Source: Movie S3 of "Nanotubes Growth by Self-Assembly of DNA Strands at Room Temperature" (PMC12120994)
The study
The authors work with five short synthetic DNA strands designed to pair into a double-crossover tile; such tiles can link through sticky ends into nanotubes, usually after heating and slow cooling. They test what the strands do at constant room temperature in a magnesium-free buffer with 100 mM NaCl (TANa), in bulk and in cell-sized compartments. The system is cell-free.

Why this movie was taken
It belongs to the confinement experiments. The unassembled strands (100 nM each in the droplet experiments described) were enclosed by vortexing in water-in-oil droplets made with fluorinated oil and surfactant, then kept at room temperature in a sealed chamber. One strand carries the dye Cy3, so grey-scale brightness shows where the DNA is, whether free or assembled. It is a single-panel fluorescence microscopy view, with a large droplet near the centre and smaller rounded objects around it. It is described as real-time; the incubation age, frame interval and scale are not given for this file, and no clock or scale bar is visible.

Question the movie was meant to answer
How is the labelled DNA arranged inside a droplet, and does that arrangement change over time?

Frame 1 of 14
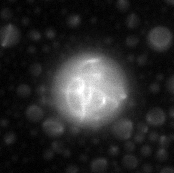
Five short DNA strands, sealed in water-in-oil droplets, have already organised into filaments in the large central droplet. By design, the strands base-pair into a double-crossover tile, whose sticky ends bind other tiles and build a lattice that closes into a tube. Sodium must screen the repulsion between phosphate backbones here, a job usually given to magnesium. In other DNA assemblies, this buffer leaves wrong pairings weak enough to undo at room temperature, so no heating step is needed (PMC10656289). The surfactant-lined oil boundary caps the supply of strands and limits how far a stiff tube can extend.

Cy3-labelled DNA in the large droplet forms curved and straight strands that cross and meet at bright nodes, with one short segment lying close to the upper boundary. These are probably nanotubes, with the thicker stretches being bundles or overlaps, since a single tube is far thinner than the optical resolution. The haze between them could be free strands, single tiles or out-of-focus tubes. Smaller droplets differ: one holds a straight rod spanning nearly its full width, one just below the large droplet holds a curved filament, and others look uniform, so their DNA may be unassembled or its structures unresolved.

Assembly therefore preceded this frame. The movie can now test whether the network is fixed, drifting, bending or still rearranging.

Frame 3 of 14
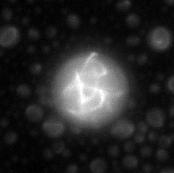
The DNA network is mobile rather than set in place: its filaments swing, bend and change depth while the droplets around them barely shift, so the motion is inside the compartments. In the large droplet, the segment that lay along the upper boundary pivots until it points inward with one end at the oil interface. The bright central node gives way to a long, straight stretch joined or overlapped by a curved filament. With no motors or fuel here, thermal motion is the likely driver, perhaps with some internal flow; because the parts move differently, rolling of the whole droplet cannot be the only cause. The thick central stretch stays recognisable throughout, which suits a bundle or entangled tubes, though overlap could look similar.

The rod in the small droplet opens into an oval outline along the rim. It was therefore probably a curled tube or bundle seen edge-on, now turning its face toward the viewer, rather than a straight rod that disassembled. Other DNA nanotubes in droplets also form rings, probably of bundled tubes (PMC8196065). A neighbour that looked uniform now shows a bright spot, so its earlier evenness did not mean its DNA was unassembled. Focus changes this large prevent any reading of growth.

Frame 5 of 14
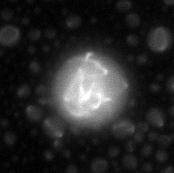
The DNA network is moving unevenly: its arms swing and change depth while a few points stay nearly in place. In the large droplet, the filament at the upper interface shortens and brightens, then reappears as a small hook. This fits a tube tilting toward the line of sight, which stacks more Cy3 in one spot, better than DNA being lost. The bright tip lies right at the droplet's edge and makes the outline look pointed, but a bright spot there would do so without any bulging of the interface. The bright spot on its right also persists, then proves to be the end of a long filament that runs to the same contact and has probably swung into focus.

The lower node of the thick central stretch holds while its arms open into a V, suggesting bundled or entangled tubes there rather than chance overlap. The curved filament beside it now shows only as a short, forked piece; focus cannot be separated from breakage.

Smaller droplets hold curled filaments too. In the upper-right droplet, the bright spot gives way to a faint ring along the rim, then to an oval; the upper-left droplet keeps its oval outline. One tilting ring in each explains this. In a droplet just below the large one, the filament runs along one side with bright ends at the rim, as if seen nearly edge-on.

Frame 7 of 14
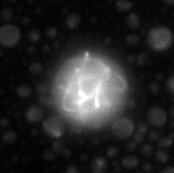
The DNA network keeps several recognisable nodes while its arms turn and bend, as expected for stiff tubes joined or entangled at a few places and jostled by heat. The bright contact at the upper interface stays put as the hook straightens; a thin tail briefly runs inward from it toward the central network, then fades. This contact, either a tube end or a sharp bend, is probably held against the surfactant layer, though by what is unknown.

The central node persists but changes from a V to a branched crossing. The forked piece beside it gives way to a straight rod with a bright lower end, so reorientation is likelier than breakage. On the right, the spot at the interface becomes an arc following the wall, as if the boundary bends a tube.

Several small droplets lose their filament outline together with any sign of elongation: two below and to the right, and those at upper left and upper right, whose ovals fade into nearly even discs. A straight rod turned toward the viewer should leave a compact spot, and none shows. A curled filament turned face-on, or one that has left focus, fits better, so the earlier elongation may have been mainly the filament's own brightness.

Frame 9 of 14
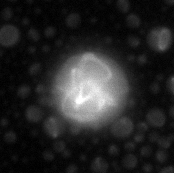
Confinement appears to bend some DNA filaments along the droplet wall. In the large droplet, the bright feature at the upper interface broadens into the top of an arch, with one arm following the wall and curling inward and a fainter arm descending the other side. The contact there is therefore more likely a bend in a longer tube, or a meeting of two tubes, than a lone tube end. Another faint filament curves along the lower wall. Bending a stiff tube costs elastic energy, so a tube longer than its compartment can probably fit by hugging the boundary; nanotubes longer than their droplet were seen wrapping its inner surface in earlier work (PMC8196065).

The central node returns from a crossing to a V with its vertex still bright, supporting a lasting junction. The straight rod beside it again shows a fork, then blurs, which favours turning and defocus over breakage.

In the upper-right droplet, two bright spots appear in the previous frame, then a narrow closed-looking loop. An oval outline was already visible in this droplet before it went even, so the same curled tube or bundle has probably rotated back into view; no new assembly is needed to explain it.

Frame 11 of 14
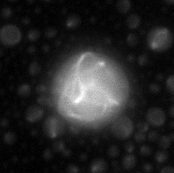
The DNA network keeps its central node while its arms turn in three dimensions and more of the resolved filament signal moves to the droplet's outer region. In the large droplet, a bright spot to the left of the arch is replaced by the arch's left arm, which comes into focus and runs from the upper interface almost to the thick central stretch. The spot was probably part of a tube seen nearly end-on. The thin tail seen earlier took a similar path, so one long tube or a chain of joined tubes may span this gap, though overlap at different depths could mimic a join. The arch's right arm shortens to a bright spot with a faint inward tail, as expected of a tube tilting toward the viewer. A filament along the lower wall brightens into a clear arc, another sign of tubes following the boundary.

The central V closes into one thick stretch, then bends near its upper end, while its bright lower tip barely moves. Its arms may have lined up in projection; zippering into a bundle is possible but unproven. The fork on the right persists, one prong now reaching toward the interface.

In the upper-right droplet, the loop tilts and narrows with a bright lower end, supporting a preformed structure in rotation.

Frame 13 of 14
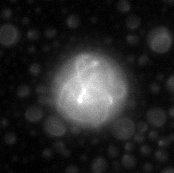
The central bundle tips through depth while keeping its place, which strengthens the case for a durable node. Its thick stretch shrinks to a bright spot at the lower tip, then lengthens again into a short rod with that end still brightest. A bundle swinging toward the viewer and partly back explains this better than falling apart and reassembling. The arch's left arm still reaches toward it, and the right arm's bright spot fades and returns with a tail heading for the left arm. The arch's contact with the upper wall has slid sideways along the interface, so it is unlikely to be firmly anchored there, unless a different part of the tube is now in focus. The fork near the right wall now looks like a bent filament continuing to the lower wall; a kink, a hinge or a branch seen from the side would all fit. A bright knob briefly stands out at the right-hand edge, probably another filament meeting the interface.

The upper-right droplet's loop narrows to a rod with bright ends, then opens into a broad oval, as expected of a curled tube or bundle turning from edge-on toward face-on. The droplet at lower left of the large one changes similarly, from a rod to an oval, which supports wall-hugging rings in several small droplets. Even-looking droplets could hide others.

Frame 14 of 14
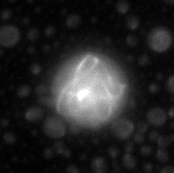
The DNA network ends the movie still mobile, with its central node in place and a long filament now following the wall. The arch's left arm swings outward and sharpens into a nearly straight line from the upper interface, then appears to continue down the left wall. It now bypasses the central bundle, so its earlier approach to the bundle was probably partly overlap at different depths; only a faint side strand still leads there. The bundle contracts into a broad, bright mass at the same place, as expected if it tips toward the viewer, though local coiling or clumping is possible. The arch's upper contact slides back toward its earlier position, which again argues against firm anchoring.

Near the right wall, several filaments meet or cross, one bending sharply at the interface, so this region holds more than a single kinked filament.

The upper-right and lower-left droplets look like even discs. Neither has a brighter rim, so their curled filaments have more likely left focus than turned fully face-on. Across the movie, arrangement changes mainly through turning and bending; growth or breakage is not demonstrated.

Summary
Five DNA strands are designed to pair into tiles whose sticky ends link into nanotubes, here with sodium rather than magnesium screening backbone repulsion and without a heating step. Filaments already exist in frame 1, so assembly itself was not filmed. Their Cy3 signal is too coarse to separate single tubes from bundles. In another movie of the study, the same strands in the sodium buffer without droplets form separate, drifting filaments, whereas in magnesium they form bright clumps.

In the large droplet, the network turns and bends while the droplet stays in place. A segment at the upper interface becomes a hook by frame 5, an arch by frame 9, and a long filament reaching the left wall by frame 14. The central bundle opens into a V (frames 5 and 9), closes into one thick stretch (frame 11) and contracts into a bright mass (frame 14), probably by tipping toward the viewer. Smaller droplets show rods, ovals, loops or even discs, often in turn within one droplet, as expected of curled filaments seen from different angles and depths. Thermal motion is the likely driver, with internal flow not excluded. Real durations are unknown.

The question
The movie answers the question partly. The labelled DNA is arranged as a crossing, apparently connected filament network over a diffuse haze, with some filaments curving along the droplet wall (frames 7, 9, 11 and 14). The arrangement clearly changes, and gradually: the pattern in neighbouring frames correlates at about 0.7, against 0.35 for frames seven apart. The upper filament, the central bundle and the right-hand fork all reorient, while the bundle's brightest point stays within about an eighth of the droplet's diameter from frame 4 onward. Turning, bending and focus shifts explain most of this. Growth, breakage, joining and clumping cannot be judged from one focal plane, and the haze could be free strands, tiles or out-of-focus tubes. Without a clock or scale, rates and lengths remain unknown.

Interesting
1. The bright central node persists while its arms swing (frames 4 to 14). It could be a bundle, an entanglement or a sticky-end junction. I am fairly confident that it lasts, but not of its nature. Two-colour tubes, super-resolution imaging or electron microscopy of released contents could test this.

2. Small droplets show one curled structure from several sides: a rod opens into an oval (upper left, frames 1 to 5), and a rim ring (frame 4) becomes an oval, a narrow loop (frame 9) and a rod (frame 12) at upper right. Rings of bundled DNA nanotubes are known in droplets (PMC8196065), so confinement probably curls tubes longer than the droplet's diameter; I am fairly confident. The upper-left droplet stays even from frame 7 on, so its ring may have settled flat or left focus. Three-dimensional imaging across droplet sizes should show rings replacing straight rods as diameter falls below tube length.

3. A filament bend or end stays near one place on the upper interface from frame 3 to frame 9, then slides by roughly 20 degrees along the wall by frame 12 and partly back by frame 14. Elastic pressing of a stiff tube fits this sliding better than firm adhesion, and the surfactant is expected to limit DNA adsorption (PMC8196065); confidence is low, because another part of the tube may have come into focus. Changing the surfactant or salt, and tracking contact lifetimes, would separate the two.

